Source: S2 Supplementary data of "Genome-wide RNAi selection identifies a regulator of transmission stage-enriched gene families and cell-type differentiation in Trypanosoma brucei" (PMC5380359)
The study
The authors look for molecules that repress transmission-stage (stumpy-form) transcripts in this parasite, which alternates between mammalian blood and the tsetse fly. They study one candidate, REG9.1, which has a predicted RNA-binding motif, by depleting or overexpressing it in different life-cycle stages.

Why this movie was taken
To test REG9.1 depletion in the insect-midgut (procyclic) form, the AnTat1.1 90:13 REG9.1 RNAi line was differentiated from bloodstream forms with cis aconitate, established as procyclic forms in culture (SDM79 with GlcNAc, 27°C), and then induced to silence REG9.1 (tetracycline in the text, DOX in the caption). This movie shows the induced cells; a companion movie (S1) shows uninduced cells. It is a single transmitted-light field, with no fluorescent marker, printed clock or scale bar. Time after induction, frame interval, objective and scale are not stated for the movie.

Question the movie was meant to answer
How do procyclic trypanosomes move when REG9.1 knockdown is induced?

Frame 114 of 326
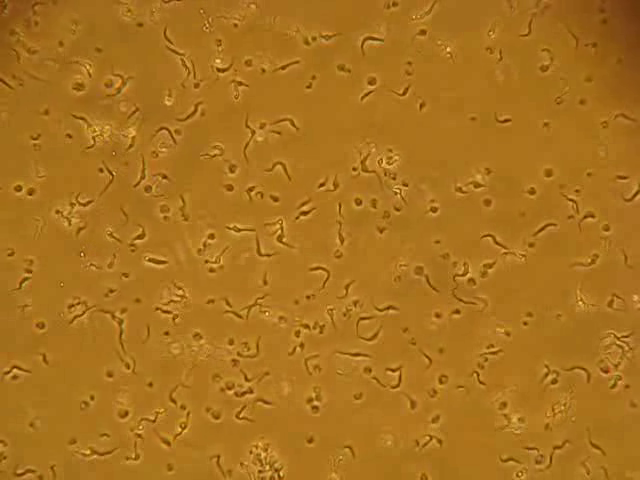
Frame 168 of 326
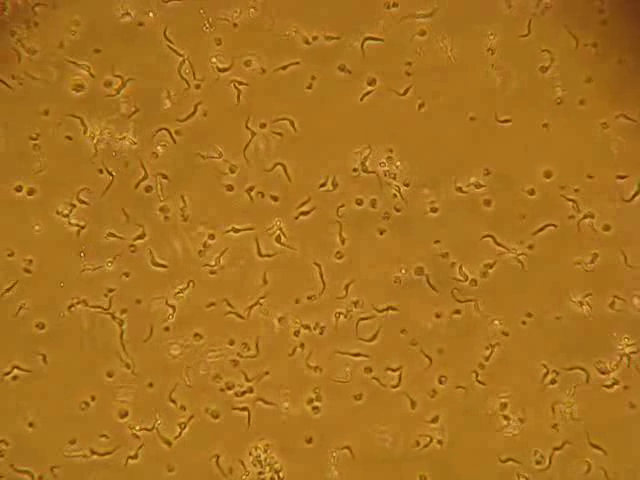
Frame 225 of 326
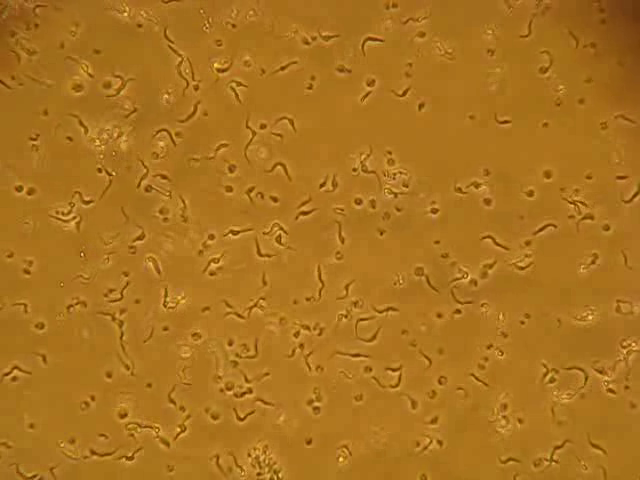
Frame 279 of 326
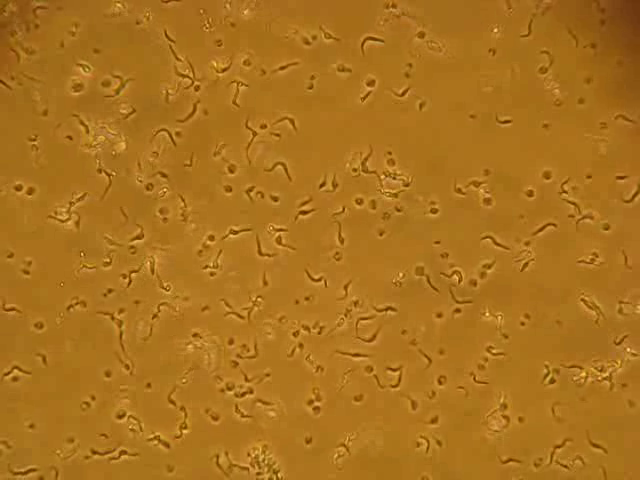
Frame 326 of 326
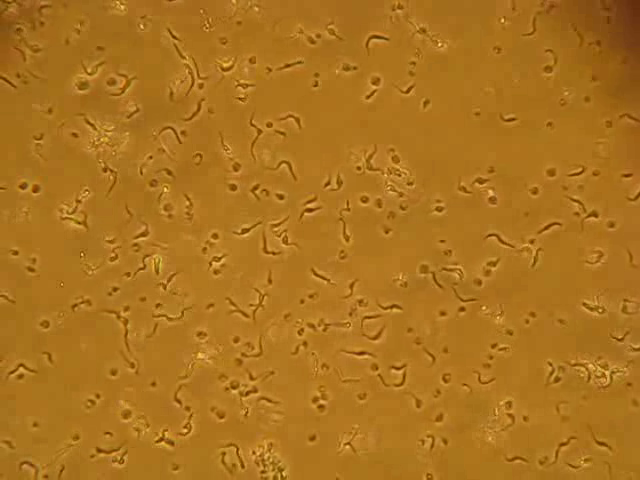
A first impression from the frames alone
One beating cell draws out into a long wavy strand and resolves into two, releasing a short motile piece: possible final daughter separation. Seen: a compact V- or C-shaped beating cell (frames 186-214) becomes a long S-shaped strand (223-233). By frame 242 a short wavy piece lies apart from a V-shaped cell that stays near the original site. The short piece keeps changing shape (strand, loop, L, ring) to frame 326 and looks clearly shorter than most elongated cells. Known: late trypanosome cytokinesis leaves daughters joined near their posterior ends, and flagellar motility helps pull them apart; procyclic cells can also produce small anucleate zoids. Inference: this may be abscission with unequal products, which would bear on whether tangles contain undivided daughters. The notes do not describe it. Two overlapping cells drifting apart is a real alternative.

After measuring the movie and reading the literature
Two joined parasites pull apart on film
In a film of insect-stage trypanosomes with the gene REG9.1 silenced, one apparent beating parasite is two unequal parts that share an end and then come apart, which looks like ordinary late cell division, and a pair in the untreated control film separates in a similar way.

Late in division, the two daughters of an insect-midgut trypanosome stay tied near their posterior ends, and their beating helps pull them apart. The first reader suspected this in the REG9.1 knockdown film. The limits come first: there is no DNA or flagellum label, one pair was followed per film, and two measurements of a bridge failed to show a thin link during the stretching phase.

The separation itself is there. The "one" beating cell is two segments hinged at one point from about frame 40. In frames 1-30 an arm is already there, directed towards a thread on a round neighbour; I read its later swing to the left as the same arm, turning end-on. Nothing is seen arriving. At 196-212 the parts touch in 8 of 17 frames; from 228 they touch in 0 of 99. Centroid distance rises from 14 to 31 px. Both parts keep bending. Drift is under 1 px and no frames repeat. The exact break frame is not established, and late gap values are inflated by fragmentation of the larger part.

The free piece is short, 18.5 px against a field median of 24.6 px, but close to the lower quartile. It stays near its partner, so a hidden link cannot be ruled out.

The control matters most. In the uninduced film, 1 pair of end-to-end cells merges in 12 of the first 24 frames and in 0 of 72 from frame 100, while centroid distance rises from 21 to 54 px. A true joint there is also unproven. The event is therefore no evidence of a knockdown defect, and no rate can be given.

The source paper does not describe this separation in the passages I read. It reports elongated cells, many zoids and poor motility on induction; Fig 6B shows a thin cell with only a small DAPI dot touching a nucleated one. Zoid release remains possible, but unequal daughters are normal. The nearest paper, PMC4159584, already filmed bridge and abscission in procyclic cells, so little is new here.

My reading: abscission about 60% (zoid release about 10% within it); two stuck cells letting go 25%; fragmentation 6%, overlap 5%, artefact 4%. Shared end followed by separation is seen in 1 of 1 pair followed; division is inferred. Filming labelled pairs, with nuclei, kinetoplasts and flagella counted in induced and uninduced cultures, would decide it.

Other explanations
1) Two cells stuck end to end (adhesion, debris, entangled flagella) that let go, about 25%. For: crowded field, tangles, a thread from a round body beside the joint, and no measured bridge while stretching. Against: one persistent end joint and no arrival.
2) One cell losing a fragment or flagellum, about 6%. For: thin, small piece. Against: repeated bending through frame 326, body-like darkness.
3) Free overlap in projection, about 5%. Against: the shared end persists.
4) Compression or focus artefact, about 4%. It may explain brief gaps at 213-220, but not parts staying separate for 99 frames.
Within division, zoid release (about 10% overall): for, the paper's many zoids and Fig 6B +DOX; against, ordinary daughters are also unequal, and no DNA label.

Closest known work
Nearest: PMC4159584 (passages opened): live procyclic and bloodstream T. brucei joined by a cytoplasmic bridge and then abscission (Movies S1-S3; one pair attached 24.5 min). Same kind of event in better images; left as new here is only that one such separation occurs in a REG9.1 RNAi culture, with no evidence of a changed process. PMC6771564 (passages opened): new-flagellum daughters are shorter than old-flagellum daughters, measured on cytoskeletons. PMC1914216 (passages opened): review; daughters stay joined at posterior ends, beat contributes to procyclic abscission, procyclic cells can divide into 1N1K plus a 0N1K zoid. PMC2583928 (passages opened): time-lapse of procyclic cytokinesis, zoids mentioned. PMC1579245 (abstract opening only). No live film of zoid release found in checks, a search of titles and abstracts only.

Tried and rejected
Arrival of a second cell: none seen back to frame 1. Bridge-path test: often at null even when the eye sees a joint; its gap values at 224-228 (13-18 px) are seed errors, replaced by a check. Corridor bridge test: mixed before 228, none after. Component lengths in a check not used (halo fragmentation). A first bridge test returned nothing. Knockdown specificity rejected (S1). Two other S1 groups were unclear and not counted. Tests that cannot be run: DNA and flagellum identity, event rates, real time.

